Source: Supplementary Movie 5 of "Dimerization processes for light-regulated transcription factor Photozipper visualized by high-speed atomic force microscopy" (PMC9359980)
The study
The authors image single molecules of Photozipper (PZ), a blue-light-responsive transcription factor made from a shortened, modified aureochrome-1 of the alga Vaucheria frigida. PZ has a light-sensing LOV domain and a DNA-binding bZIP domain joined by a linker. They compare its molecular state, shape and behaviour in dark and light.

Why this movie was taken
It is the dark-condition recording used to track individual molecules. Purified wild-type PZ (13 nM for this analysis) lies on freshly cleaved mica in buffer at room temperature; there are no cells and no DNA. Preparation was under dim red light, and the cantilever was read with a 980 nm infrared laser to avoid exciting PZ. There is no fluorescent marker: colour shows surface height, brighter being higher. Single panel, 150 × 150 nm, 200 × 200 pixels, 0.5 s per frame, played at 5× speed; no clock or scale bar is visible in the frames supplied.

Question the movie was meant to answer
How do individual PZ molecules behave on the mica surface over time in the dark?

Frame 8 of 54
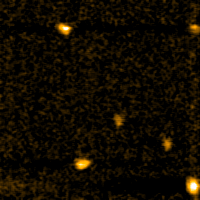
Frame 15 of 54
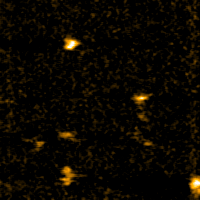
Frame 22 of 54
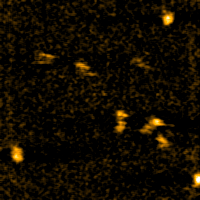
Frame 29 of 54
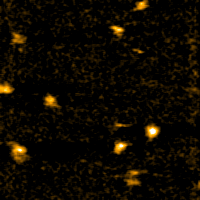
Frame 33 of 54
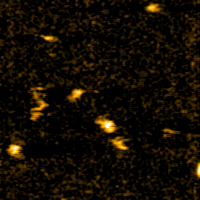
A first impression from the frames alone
Suspected dissociations share a two-lobed intermediate, while the clearest association is abrupt. In four places a tall compact particle is followed by a body with two lobes about 7-10 nm apart. In frames 8-11, 41-43 and 50-54 two separate bodies follow. In 31-33 the site empties and the partners were not followed. The clearest joining (49-50) goes from two bodies about 20 nm apart to one tall particle within one scan, with no lobed stage caught. Inference: dark contacts may open through a defined extended state, for example one interface released while another still holds, whereas closing is quick once the molecules touch. Tip pulling or half-second sampling could create the asymmetry.

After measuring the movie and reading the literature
No established two-lobed step in protein separation
Two-lobed shapes appeared around 8 of 13 candidate separations and 2 of 8 candidate joinings of a light-sensing protein in the dark, a difference too small in numbers to trust, and their spacing is broad enough to be neighbouring molecules seen at the limit of the microscope.

Photozipper molecules skate across mica in the dark, and some form tall particles that later seem to come apart. The first reader proposed that they open through a defined two-lobed state but close abruptly. The lobes are there; the mechanism is not shown; the asymmetry is undecided.

What went against my sceptical reading comes first. I ran the missing test: align automatic candidate events on the moment a compact tall particle disappears or appears, with the same rule run in both time directions. Two-lobed bodies occurred in the two neighbouring frames of 8 of 13 splits and 2 of 8 joins (p=0.18). All 18 settings leaned this way for the first frame, none significantly; the smallest p, 0.056, was for lobed or elongated shapes. Simulated free separation at the paper's mean monomer diffusion gave lobes in only 28.5% of cases, fewer than seen (p=0.013), although slower diffusion fits. The volume test cannot be run, because brightness appears rescaled in each frame.

Of the reader's four sites, three have clear lobes, 6.9-9.8 nm apart; frame 32 is a streak that fails the rule. The clear joining at 49-50 lasts one frame and is two-lobed again at 51, so it may be a brief collision. Two other joinings, by eye, pass through an elongated but not two-peaked body, at 18 and 39. One particle followed by position for 18 frames is two-lobed once without separating.

The defined spacing does not hold. Over 68 two-lobed bodies it runs from 5.0 to 14.6 nm (5-95%), with 32% at 7-10 nm, not distinguishable from simulated touching neighbours (KS p=0.19). An unaligned count over 49 compact particles was 8 next versus 5 previous frames, p=0.55, but mixes in stable particles.

In light, one split is preceded by lobes and one joining by a stretched contact. Both are published movies, and the paper prints the bilobed frame before that split without discussing it (Supp. Fig. 7).

I infer that most lobed bodies are neighbours or fluctuating shapes at the limits of resolution and sampling, about 70% likely. If monomers and dimers are in equilibrium, as the paper says, a one-way route needs a driver. The tip is one candidate, documented for another protein but untested here. A loosened state on the way out keeps about 10%. These counts cover one dark movie. Raw heights, faster frames, a force series and many verified events would decide.

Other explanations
A. A loosened or partly open state, seen on the way out: about 12%. For: the lean in checks, the D=130 excess, two successive lobed frames (51-52). Against: broad spacing, no significant asymmetry, no domain resolution, frame 32 fails the rule. Which interface holds is untested.
B. The tip pulls dimers apart: about 15%, alone or as a contributor; it would allow a real asymmetry. For: scanning dissociates streptavidin-biotin in PMC7496922. Against: only weak bias of lobe axis to the slow axis (42 of 68, p=0.07); the authors argue random trajectories exclude tip force. No force series, untested.
C. One moving monomer drawn twice: minor. Simulated 2.8% (D=130) to 12% (D=260) two-lobed; 20 of 205 small dim objects were two-lobed.
D. Normal LOV-LOV bilobed dimer: Supp. Fig. 4 lobes are about 2-3 nm apart, too close for 7-10 nm; the more extended examples in Supp. Fig. 5 were not measured.
E. A third molecule arriving: plausible at 10 and 32, where summed brightness rises (94 to 130; 112 to 139); scaling prevents a firm test.
C-E could contribute to the leading explanation and are not given separate shares.

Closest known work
PMC9359980 (source, opened): nearest. Same protein; prints a bilobed frame before a light dimer separates and reports dark lifetimes. Left as possibly new: only the dark directional question, which is not established here.
PMC7496922 (opened at passages): HS-AFM scanning dissociates streptavidin-biotin under gentle conditions; another system, supports the tip rival.
PMC10823521 (abstract opening only): multistep nucleosome disassembly by HS-AFM; much larger complex.
PMC8184817 (abstract opening only): Photozipper mutants and light-induced dimerization; no single-molecule unbinding route.
Searches at checks found no stepwise Photozipper or bZIP unbinding intermediate by HS-AFM; five searches of openly licensed titles and abstracts only.

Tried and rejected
Summed brightness against an in-frame reference: unreliable because of apparent per-frame scaling and clipping. Lobe orientation as a scan test: weak, p=0.07. Pair-distance excess: not interpretable, because double peaks in one body count too. Unaligned 49-particle test: superseded by the aligned one, since it mixes in stable particles. Automatic events in checks were not confirmed one by one and can include third molecules or misidentified particles; the reader's sites at 8-11 and 31-33 fall outside the main-setting rule, while those at 41-43 and 50-54 vary by criterion (only 50 is in the main list). Height scale was taken as linear in the green channel; the first pass used summed colour.

